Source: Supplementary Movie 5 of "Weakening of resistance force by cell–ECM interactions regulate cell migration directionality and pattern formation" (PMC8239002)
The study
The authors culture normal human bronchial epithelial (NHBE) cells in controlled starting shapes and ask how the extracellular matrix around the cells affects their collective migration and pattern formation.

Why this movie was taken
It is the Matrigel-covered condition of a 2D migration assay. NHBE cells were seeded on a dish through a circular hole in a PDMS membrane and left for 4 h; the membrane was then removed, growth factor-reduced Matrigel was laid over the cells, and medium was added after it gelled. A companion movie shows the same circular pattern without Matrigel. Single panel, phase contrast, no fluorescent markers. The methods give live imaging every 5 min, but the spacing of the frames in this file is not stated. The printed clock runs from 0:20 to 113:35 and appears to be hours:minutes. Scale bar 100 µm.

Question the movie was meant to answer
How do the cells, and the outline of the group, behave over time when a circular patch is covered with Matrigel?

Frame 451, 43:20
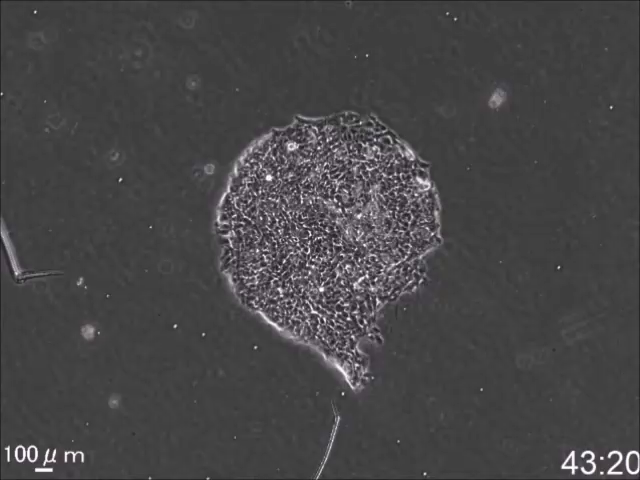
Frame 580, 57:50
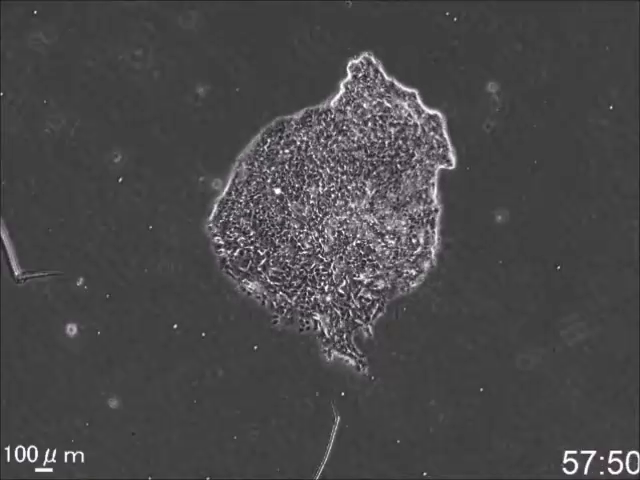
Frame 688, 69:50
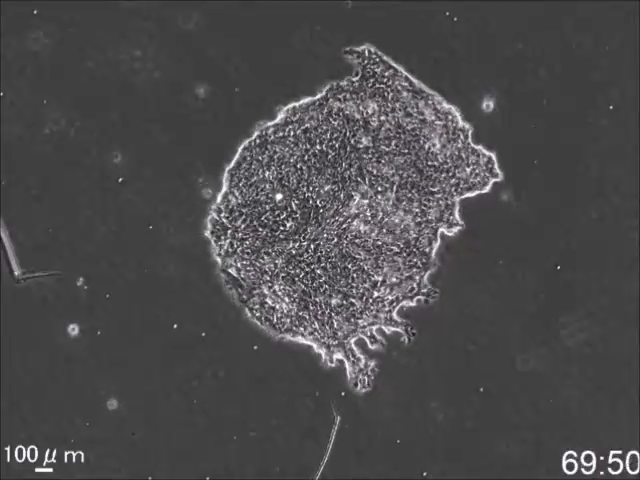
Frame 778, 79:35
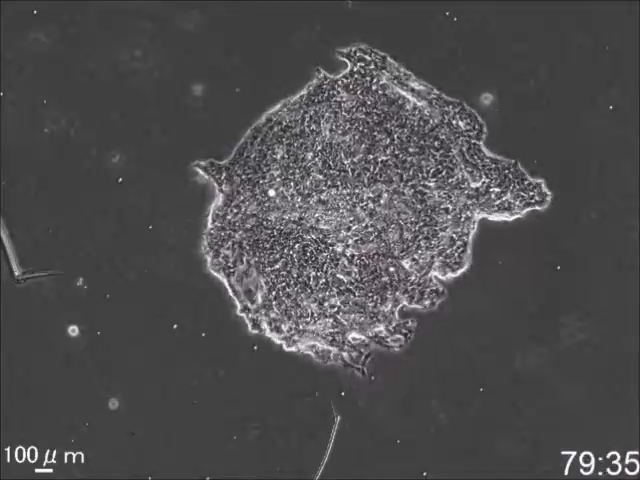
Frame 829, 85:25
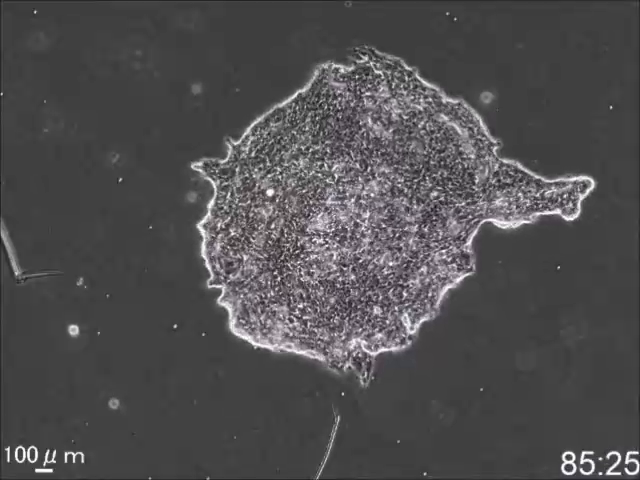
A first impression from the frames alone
A frayed, dim-edged sector travels clockwise round the rim several times faster than the cells circulate. Seen: the loose, dim margin is on the lower-right flank at about 49-55 h, at the bottom and lower left at about 57-62 h, and on the left at about 64-66 h. Each sector re-seals with a bright edge afterwards. A dim upper-right rim at about 76-80 h may be the continuation. This is roughly 10 degrees/h. Cells circulating at 20-35 µm/h at a radius near 0.65-0.7 mm turn only about 2-3 degrees/h. Inference: the rear state is not carried by cells. It is probably a wave of rim polarity or tension passing through cells that switch front/rear state in turn. A full turn would take about 30-35 h, similar to the roughly 30 h up-down-up cycle before it.

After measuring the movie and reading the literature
A gel-covered cell patch's ragged rear moves round
In one round patch of airway cells under gel, the ragged trailing edge moved about 140 degrees round the rim, faster than the rim cells did, while the direction of the whole patch's flow swung the same way as back-and-forth sliding gave way to spinning.

First, the limits: this is one episode in one patch. No undisturbed covered-circle replicate was available, no signalling or force reporter exists, and in the one other covered patch whose rim I measured the travelling sector did not repeat.

Under Matrigel the patch stays near its starting outline for two days. Its rim has two looks: bright and smooth, or dim and ragged. The first reader saw the ragged part travel clockwise from 49 h. It does: frames show it moving from right through bottom to left, and a rim kymograph shows a sloping dark band. Its direction goes from 38 to 180 degrees between 46 and 65 h, about 7.6 degrees/h. Rim cells turn outward again in roughly the same order, at 51-53 h on the right and 65 h on the left, though the times of strongest inward motion are less orderly. Tracers on the rim moved only 0.6-3.2 degrees/h, so cells do not carry the sector. It does not complete a turn: it closes from both ends and is gone by about 72 h.

The interior flow turns too. Until about 47 h the patch slides up and down along one axis. Its rear direction then swings from 85 to 204 degrees between 48 and 60.5 h, while sliding weakens and clockwise spin grows. Together these make an off-centre vortex whose fitted centre enters from the right at about 50 h, passes bottom, left and top, and comes within 50 um of the middle by 73-75 h. Its path is irregular, and later it drifts left again. Rim brightness follows rim motion by 5-7 h (r=0.64), so a ragged edge is probably a delayed sign of retreat. The match is imperfect: the sector is already 40 degrees behind at 46 h, and after 62 h the flow turns on while the sector stalls. Whether rim or interior leads is untested.

The uncovered circle simply expands without a swing. The covered triangle and the bead-perturbed patch change flow direction, partly by switching through weak flow, with no clean match to spin.

The paper says the cells 'meander' and, beside a simulation, 'migrated rotationally'; its Fig. 2e stills stop at 40 h. Supplementary Fig. 1 was not viewed. Confined rotation is known, and a simulation reports a wandering rotation centre. I score this as a new case of a known kind.

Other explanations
1. Autonomous wave of rim polarity or tension that drives the interior (first reader). For: the sector outruns the cells, and dim direction departs from flow direction after 62 h. Against: rim radial-velocity dipole rear (76, 97, 109, 134, 148, 163 deg at 47-60 h) turns with or slightly behind the core; brightness lags rim motion by 5-7 h; the sector closes from both ends. Needs ERK/Rac/myosin reporters, which do not exist here. About 0.12.
2. Separate local fraying events that happen to be in order. For: peak inward times have a reverse-ordered stretch and an 11 h jump; one episode. Against: ordered brightness and re-advance times and match to core flow at 48-60 h. About 0.12.
3. Sector carried by cells: tracers move 0.6-3.2 deg/h against 7-8. About 0.02.
4. Optical or focus artefact: PIV and outline agree with brightness. About 0.02.
5. Worn gel or the lower finger steers the swing: plausible from the source paper's claim that worn gel guides cells; not tested, and compatible with the best explanation.

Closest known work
PMC4686989 (opened, found passages only) is nearest: simulated confined epithelial sheets rotate coherently when polarity follows velocity, and its S3 Video legend says 'For higher values of xi, center of rotation keeps on changing'. Same: a moving rotation centre under confinement. Left as new: it being seen in real cells under gel, at the slide-to-spin change, with a ragged rear that follows for about 140 deg.
PMC8239002 (opened, source): meandering and rotational migration in words only.
PMC9943890 (opened, found passages only): T84 colonies rotate like a disc; cites confined MDCK rotation. No orbiting centre or travelling rear sector in those passages.
PMC8854302 (abstract only): theory of collective translation, self-spinning and edge currents under circular confinement.
PMC10499792 (abstract only): few cells in circular confinement synchronised by actin waves.
Six queries, many off-topic results; absence from print is weakly tested.

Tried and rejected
Full circuit of the rim: rejected. Upper-right continuation at 76-80 h: rejected. Transport by cells: rejected with tracers. Splice or segmentation artefact: none found. Repeat in the Movie 6 triangle: not supported; dim direction stays at 165-245 deg for most of 5-32 h and then goes to 331-3 deg by 36-46 h, passing through 286 deg, against the flow's sense. Its flow rear goes 253, 146, 1, 276 deg counterclockwise, but much of the change is between 19.5 and 25.5 h through weak flow (147 to 17 deg, errors up to 70 deg), with a steady stretch near 0 deg at 27-34 h. Movie 13, disturbed by beads: rear goes 183 to 33 deg through weak flow at 15-18 h while spin has the opposite sign, later 34 to 261 deg with matching spin. A check failed on missing values; checks printed most rows, then stopped on a missing value, so no Movie 6 kymograph picture was made. Movie 13 rim brightness was not measured.

